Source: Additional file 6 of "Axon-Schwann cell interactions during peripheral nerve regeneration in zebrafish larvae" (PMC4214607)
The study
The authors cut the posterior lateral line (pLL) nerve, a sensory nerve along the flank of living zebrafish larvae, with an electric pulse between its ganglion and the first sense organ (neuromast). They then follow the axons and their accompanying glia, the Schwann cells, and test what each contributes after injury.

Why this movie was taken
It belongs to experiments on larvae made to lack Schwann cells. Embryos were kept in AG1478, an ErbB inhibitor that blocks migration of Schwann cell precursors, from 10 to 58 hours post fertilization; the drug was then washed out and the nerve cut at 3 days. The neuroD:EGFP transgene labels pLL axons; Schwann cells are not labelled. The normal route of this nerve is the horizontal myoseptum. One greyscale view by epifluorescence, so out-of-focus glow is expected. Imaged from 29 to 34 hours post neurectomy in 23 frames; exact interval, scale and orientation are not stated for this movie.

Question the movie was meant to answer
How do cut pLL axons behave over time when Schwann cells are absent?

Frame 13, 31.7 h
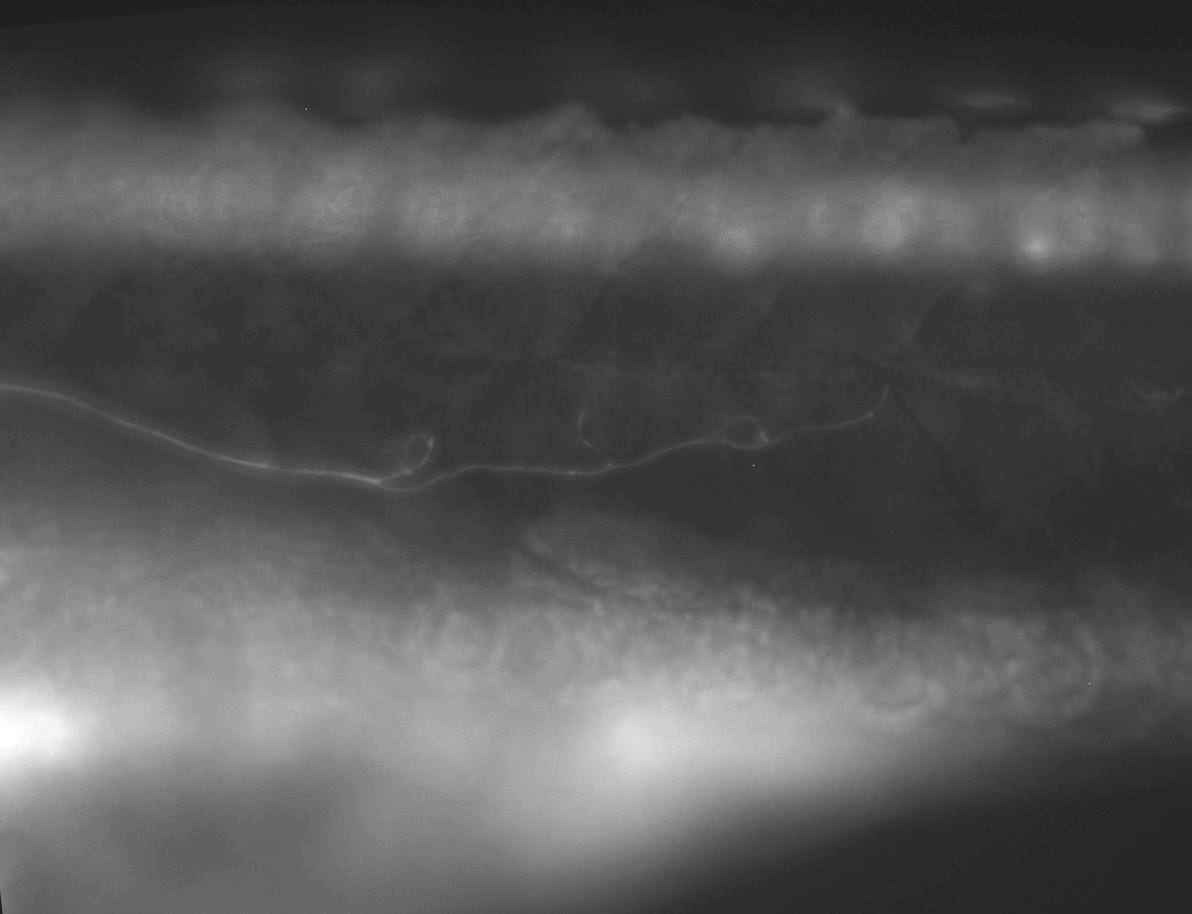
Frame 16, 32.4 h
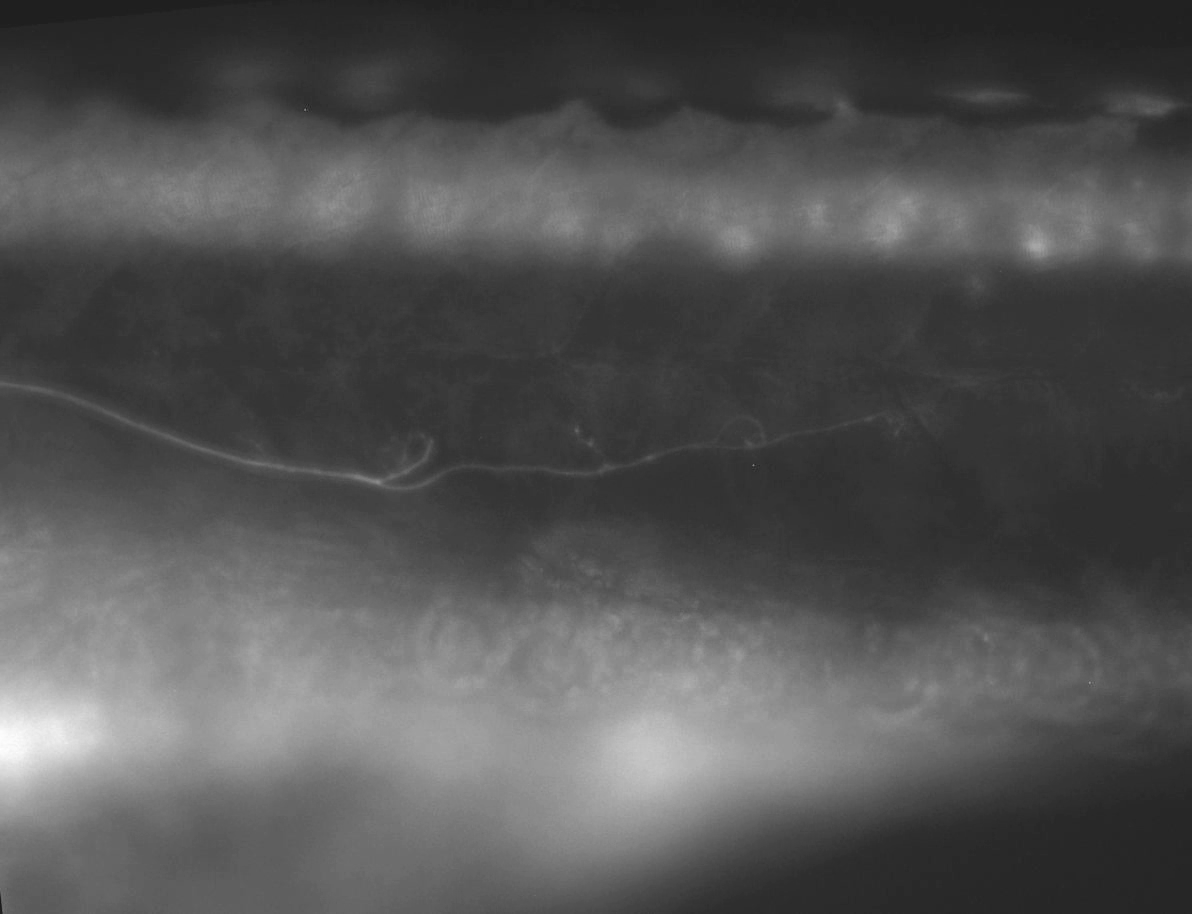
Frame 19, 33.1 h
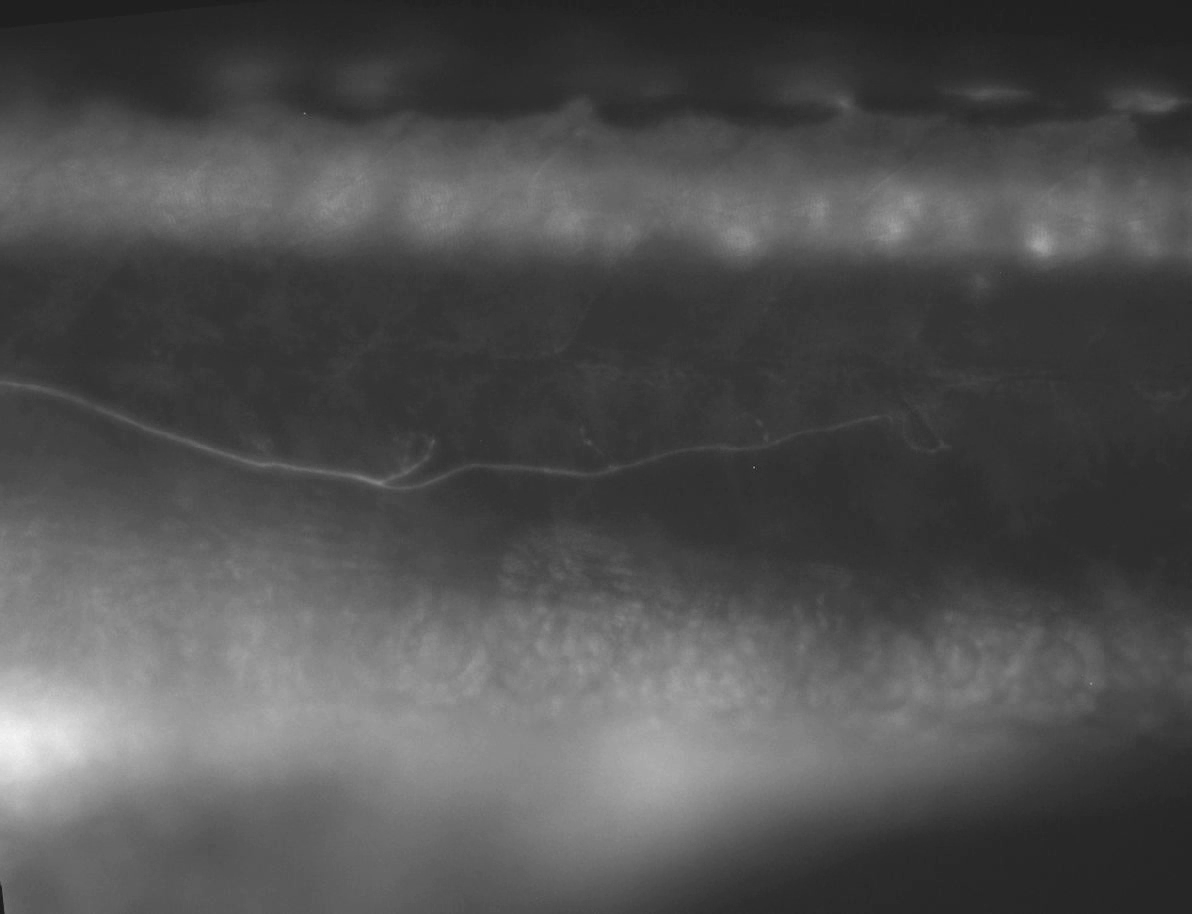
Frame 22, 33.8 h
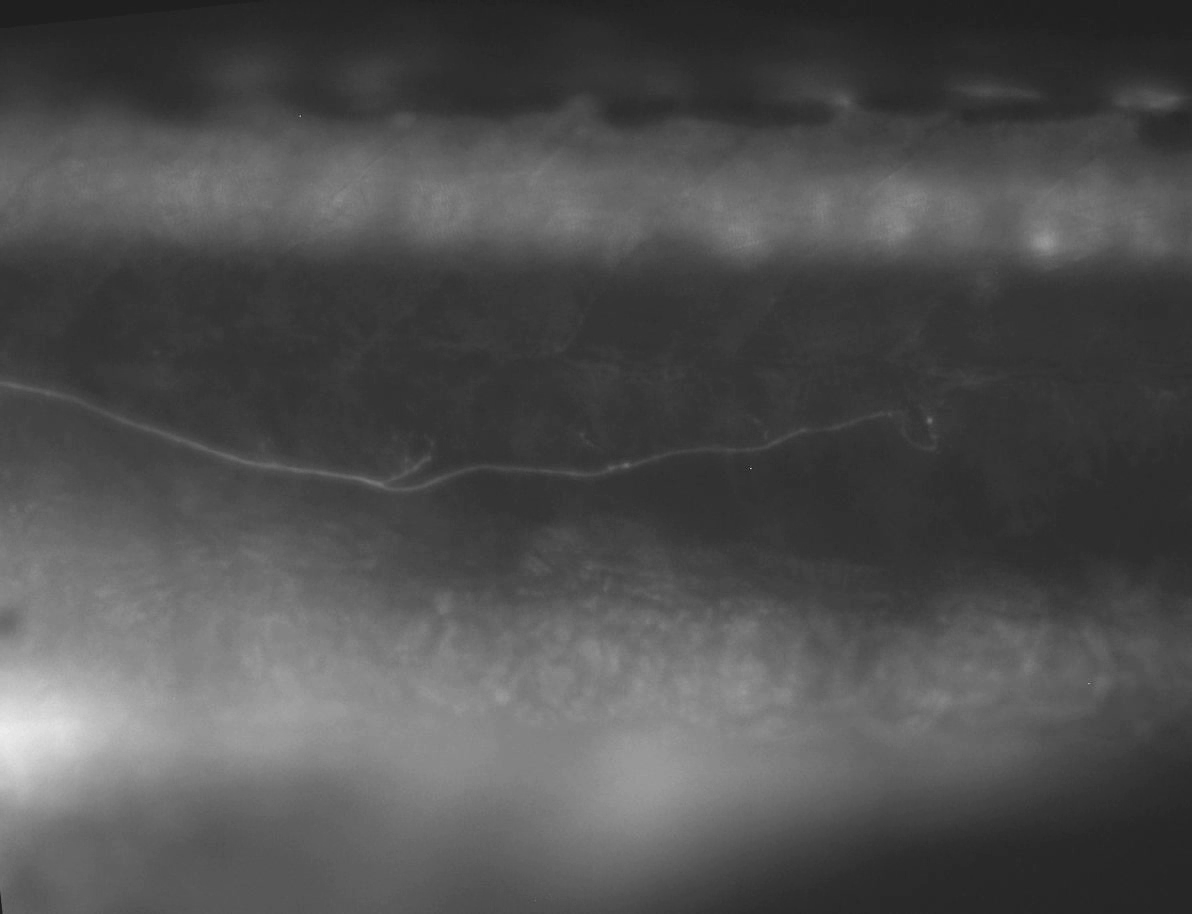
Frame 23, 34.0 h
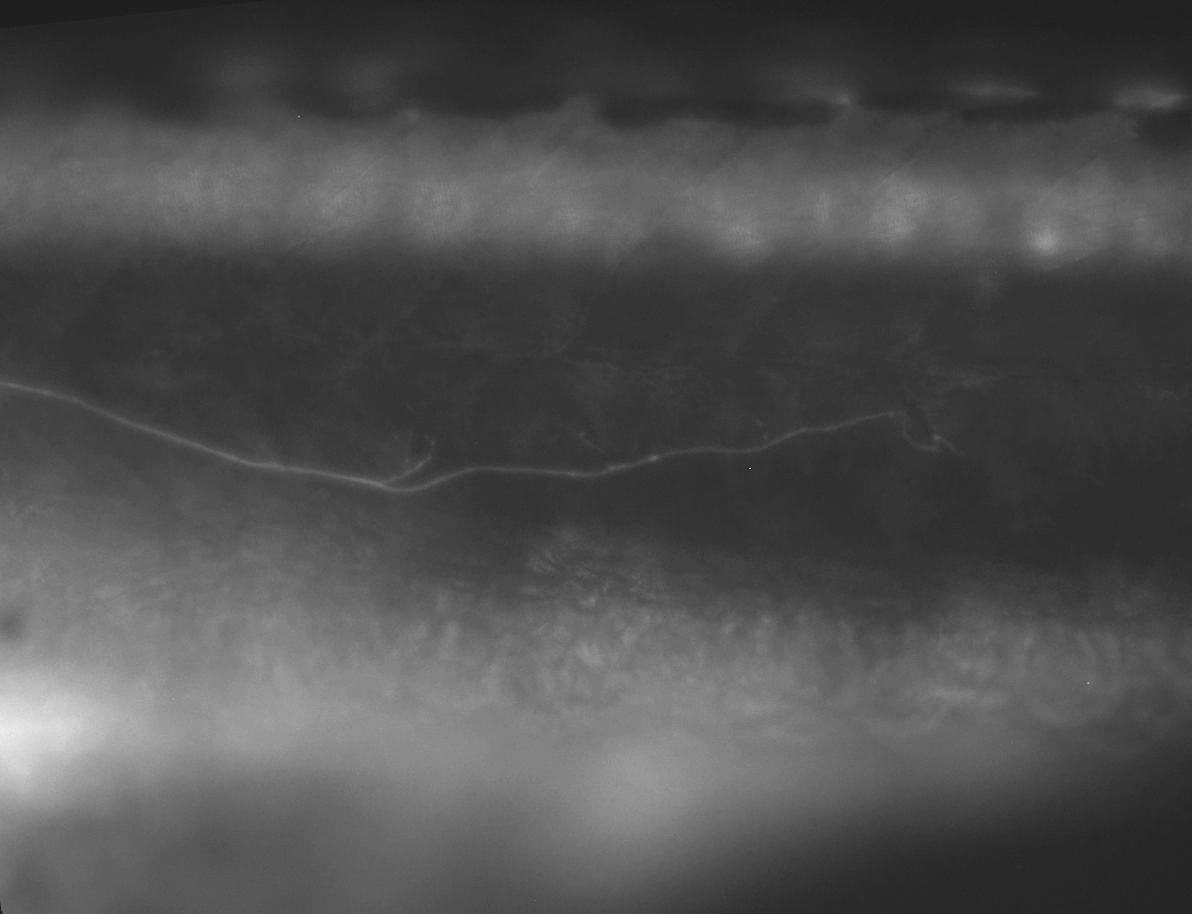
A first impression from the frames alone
The leading axon stalls, forks and runs down one side then up the other side of a segment boundary. Seen: the tip gains about 1.6 segments tailward before the line and under half a segment after meeting it. There it forks (frames 13-15), bends ventrally and crosses (16-19), then hooks dorsally along the far side (20-22). Known: boundaries between muscle segments are rich in matrix, and lateral line axons normally cross them together with glia. Inference: boundaries may act as checkpoints that glia or their basal lamina help axons pass. The background does not explain a stall at one particular place.

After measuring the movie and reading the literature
Unguided axon loops at a muscle-segment boundary
In one fish larva lacking Schwann cells, a regrowing sensory axon slowed, forked and curled at one muscle-segment boundary, but a faint round body already lay at that spot and earlier boundaries did not hold the axon up in the same way, so the cause cannot be decided.

What cannot be tested comes first: this movie has no label for septa or sense organs, and no movie shows tips crossing intact boundaries with glia present. Cause is therefore open.

What is seen is real. One axon, in one larva, advances 1.33 segments in the first half of the movie and 0.47 in the second. It turns and forks at an oblique line in frames 13-14, runs down the near side, crosses in frames 18-19 and hooks up the far side. Drift is too small to matter. The line precedes the axon and fits the ventral arm of a segment chevron whose dorsal arms repeat about every 180 px. By frame 23 the hook is gone and a process heads tailward, so it is a detour rather than a block.

The boundary reading is weak. The slowdown is not significant (p = 0.07-0.16), and path growth falls only by a third. The full sequence is at 1 of 3 predicted boundaries; the previous one delayed the tip about two frames. Of six forks, spurs and rings, four lie within 20 px of predicted crossings under one calibration and two under the other (mean-offset p = 0.014 or 0.07, post hoc). In S8 the tip slows on both sides of a septum with no neuromast, but crosses quickly and does not fork. In S7 the axon turns back near a septum junction without the sequence.

A confound was missed. A round patch lay where the axon later curled, at 8.5 grey levels of contrast before arrival, while 95% of other axon-free positions were below 1.8. Larvae without Schwann cells make extra neuromasts, and in S7 these are of similar relative size and sit just behind septa. In S8 axons loop inside labelled neuromasts. But the same test failed at this axon's other loop, where no patch lay at the centre. The patch explanation is thus limited to one of two loops, and the patch's identity is inference.

The source paper already describes this axon as exploring outside the myoseptum and failing to advance. An earlier study shows similar diversions and a possible guidance role of neuromasts. What remains new is only the location of one detour; no passage I read links such detours to segment boundaries.

Verdict: a confirmed event, a further instance of known erratic growth, with a place that is suggestive and a cause undecided between a local body (about 40%), chance exploration (30%) and the boundary (25%). Septum and neuromast labels, with and without glia, would settle it.

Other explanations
1. Undirected exploration meeting the line by chance. About 30%. For: forks recur along the path; slowdown p = 0.07-0.16; authors describe growth and retraction in many directions; the second loop had no preceding patch. Against: close fit of this loop to line and patch.

2. Boundary matrix hinders or steers axons lacking glia (first reader). About 25%. For: limbs run along both sides of the line; 4 of 6 nodes within 20 px of predicted crossings under one calibration; S8 slows on both sides of a septum without a neuromast. Against: full sequence at 1 of 3 predicted boundaries; the one near 770 px cost about 2 frames (tip x 800, 780, 850 in frames 7-9); 2 of 6 nodes are 45 px off and only 2 of 6 are within 20 px under the other calibration; S8 crosses 608-641 in one fast step with no fork; no label, no control.

3. Light damage or declining health. About 4%. Against: extension in frames 17-19 and 23.

4. Drift or focus change. Under 1%.

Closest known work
Nearest: PMC4214607 (opened), this very movie. Same: erratic growth, failure to advance. Left as new: only that one detour lies at a segment boundary with a pre-existing round patch, n = 1.
PMC3780720 (opened at passages): axons without Schwann cells divert dorsally or ventrally; copper loss of neuromasts also causes diversions that end as hair cells return. No boundary link in passages read.
PMC4457030 (opened at passages): ErbB2 mutants, regrowth counted in somites (controls 0.4 per h); somites are a ruler, not obstacles.
PMC12330684 (opened at passages; journal version PMC12848573 only as search result): regenerating branches pass fixed epidermal gaps at neuromasts with col18a1a Schwann cells; glia present, not muscle boundaries.
PMC4823859, PMC3957165 (opened at passages): Schwann-cell loss brings early intercalary neuromasts; the latter notes pea3 in a few cells near somite boundaries at 5 dpf. Neither passage follows regrowing axons at boundaries.
PMC7269675 (search result only): chick half-somites repel axons.

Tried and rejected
Drift and repeated frames: not the cause. Search for all ventral boundaries: only one clear; others predicted from dorsal septa. First S8 auto-tracking failed on static cells; repeated with masking, frames 39 and 41 discarded. Growth arrest: rejected, path growth continues. A neuromast-like patch as the general cause of loops: came out against at the second loop, so narrowed to the one hook. Far limb being only the bright patch edge: partly possible for faint parts, but the frame 22 bead and frame 23 process are new. Literature searches for pauses at vertical myosepta found no direct match.

